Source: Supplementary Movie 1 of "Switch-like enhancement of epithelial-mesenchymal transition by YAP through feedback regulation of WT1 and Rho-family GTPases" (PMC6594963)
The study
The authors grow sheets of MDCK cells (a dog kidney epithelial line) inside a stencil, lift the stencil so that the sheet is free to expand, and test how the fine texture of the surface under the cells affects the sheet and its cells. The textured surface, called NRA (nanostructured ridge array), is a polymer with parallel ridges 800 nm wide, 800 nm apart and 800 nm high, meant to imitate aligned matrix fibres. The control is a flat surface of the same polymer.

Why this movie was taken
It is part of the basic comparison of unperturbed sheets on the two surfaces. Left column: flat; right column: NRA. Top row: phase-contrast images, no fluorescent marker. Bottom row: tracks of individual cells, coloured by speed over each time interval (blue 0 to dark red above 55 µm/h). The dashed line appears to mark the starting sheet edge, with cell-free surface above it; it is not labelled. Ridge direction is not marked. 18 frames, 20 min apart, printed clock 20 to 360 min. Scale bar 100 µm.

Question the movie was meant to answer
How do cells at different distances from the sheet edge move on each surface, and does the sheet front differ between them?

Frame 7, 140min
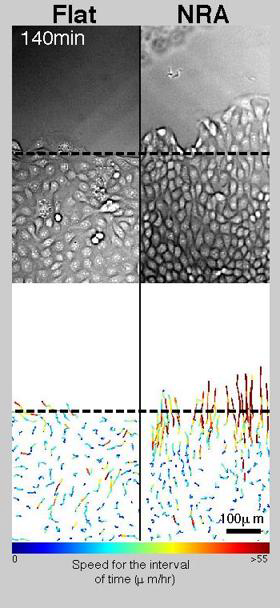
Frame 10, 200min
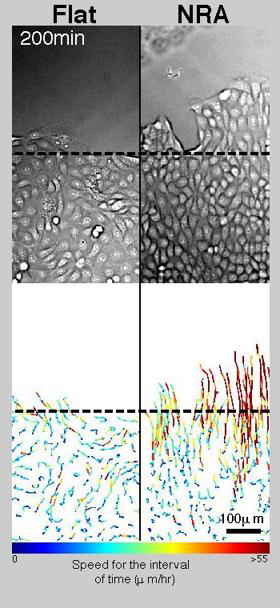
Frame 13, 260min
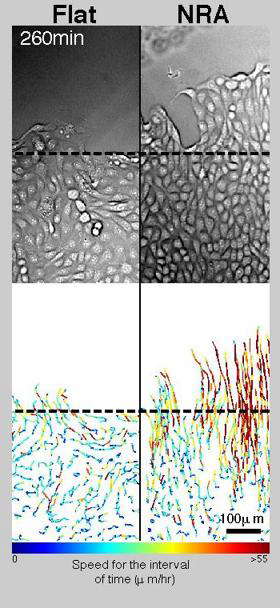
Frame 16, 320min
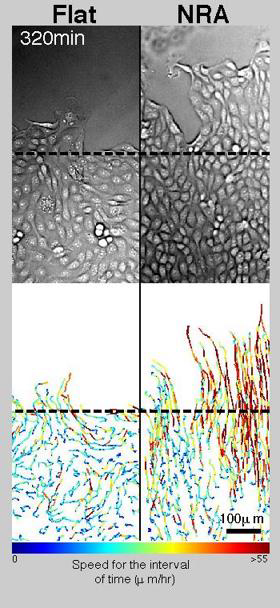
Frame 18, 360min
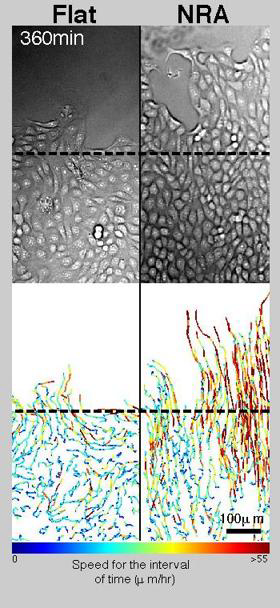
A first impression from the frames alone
Neighbouring columns of one epithelium move at very different speeds, implying a shear zone. Seen: long fast tracks beneath the flank lie beside much shorter tracks behind the notch, nearly parallel, with no visible tear. The close-ups show narrow cells elongated along the direction of travel around this boundary. From the earlier measurements (about 40 versus 10 µm/h near the edge at 260 min), neighbouring tissue must shear or exchange neighbours. Known: intact epithelia accommodate shear by cell stretching and junction remodelling. Inference: ridges may let cells slide past each other in lanes, weakening sideways coupling while lengthwise coupling stays. This could explain why the notch does not slow the flank.

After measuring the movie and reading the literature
Fast and slow lanes within one cell sheet
In one kidney-cell sheet on fine parallel ridges, side-by-side columns of tissue advanced at about 10 and 40-50 micrometres per hour for three hours, far behind the edge, but two other untreated sheets on ridges did not show such deep lanes.

The missing tests come first. Neighbour exchange, junctions and ridges turned 90 degrees could not be examined, and there is one flat sheet. The test of weaker sideways coupling came out against the reader: forward-velocity correlation across the ridges is 0.33 on NRA and 0.22 on flat. Deep lanes appear in 1 of 3 untreated NRA sheets.

The velocity difference in the Movie 1 sheet is nevertheless real. Image matching gives 6-9 um/h behind the notch and 30-51 um/h beneath the flank at the same depth, and the authors' tracks show the same columns to about 240 um depth. Deeper, track colours are too sparse and show no clear contrast, so the reach beyond 300 um rests on image matching alone. The sign holds in 10 of 10 intervals from frame 8; in frames 3-5 the step is nearly absent. The slow tissue is a trough, since tissue beneath the left lobe is also fast, and a second step lies deeper under the flank. The gradient is concentrated in 5 of 7 depth bands, half-width 20-33 um in the deep ones, one to two cells. Material lines shear by about 1.2 locally in three hours without a visible tear. Cells are lengthwise throughout, not specially at the boundary.

The difference from flat is depth, not sharpness: shear divided by mean speed is lower on NRA than flat, but the flat gradient dies within about 150 um, and lateral position explains 88 percent of the pattern on NRA against 25 percent on flat. Ridges run along the advance, so an uneven front extended backward by contact guidance is the simplest account; it is inference.

Other panels are mixed. Movie 5's untreated sheet has a finger and notch but no deep lanes, and Movie 10's control has none either, though noisy. Controls in Movies 6, 8 and 11 reuse the Movie 1 sheet. Correlation along exceeds across in 6 of 9 NRA panels, is reversed in 3, and flat shows the same direction. Across correlation vanishes in 1 of 2 E-cadherin-antibody panels, whose slow lane contains debris.

The paper averages speed by depth and reports correlation only along the ridges; its discussion already argues for weak E-cadherin coupling and cell-autonomous guidance. Figs 3-8 and later supplementary figures were not opened. Streams with shear borders on grooves are known in endothelium. What remains is one sheet's same-direction lanes behind an epithelial front: a new case of a known kind, quite possibly an accident of that sheet.

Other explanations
(1) A local accident of this sheet (density, damaged patch, ridge or coating defect), probability 0.27. For: 2 of 3 untreated NRA sheets lack deep lanes; debris lies in the slow lane of the antibody panel. Against: no obstacle visible at the Movie 1 notch. (2) Ordinary fingering velocity field, not specific to ridges, probability 0.25. For: flat also has an edge gradient (0.34-0.42/h); shear divided by mean speed is lower on NRA (0.86) than flat (1.74); edge gradients of about 0.5/h also occur in both Movie 5 panels. Against: on the one flat sheet the gradient fades within about 150 um. (3) Measurement or display artefact, probability 0.03: contradicted by manual tracks to about 240 um, split-half r=0.97 and synthetic warps.

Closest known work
Nearest opened: PMC9120158 (passages): endothelial monolayers on 5 um grooves form antiparallel streams 100-150 um wide, shear concentrated at stream borders and higher than flat. Same: lanes along grooves, concentrated shear in a continuous monolayer. Different: endothelial, no free edge, opposite directions, streams disrupted by EDTA. It cites transient antiparallel streams of epithelial cells on aligned collagen. Left as new: same-direction lanes behind an advancing epithelial finger/notch front, in one sheet. PMC6594963 (source, opened): fingers, E-cadherin loss, lower along-ridge correlation on NRA; no lateral analysis found. Abstracts only: PMC3504005 (silk topography directs corneal epithelial sheets), PMC6304124 (active-fluid fingering model), PMC11717197 (aligned fibres and epithelial clusters).

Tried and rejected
Drift or tracking error (rejected). Elongated cells as a boundary marker (not supported). One linear gradient (rejected in 5 of 7 bands, preferred in 2 of 7). Weaker sideways correlation on NRA than flat (came out opposite for forward velocity, 0.33 against 0.22; sideways velocity does decorrelate faster across on NRA, 0.57 against 0.85 at one grid step). Lanes as a general NRA feature (rejected: 1 of 3 untreated sheets). Reused control sheet as replication (rejected). Scale-bar and debris regions produced false slow blocks in Movie 6 and lower Movie 10 panels. Movie 10 panels are noisy (split-half 0.61-0.76), with peak shear up to 1.25/h that I do not trust. Movie 8 treated panels viewed, not measured.

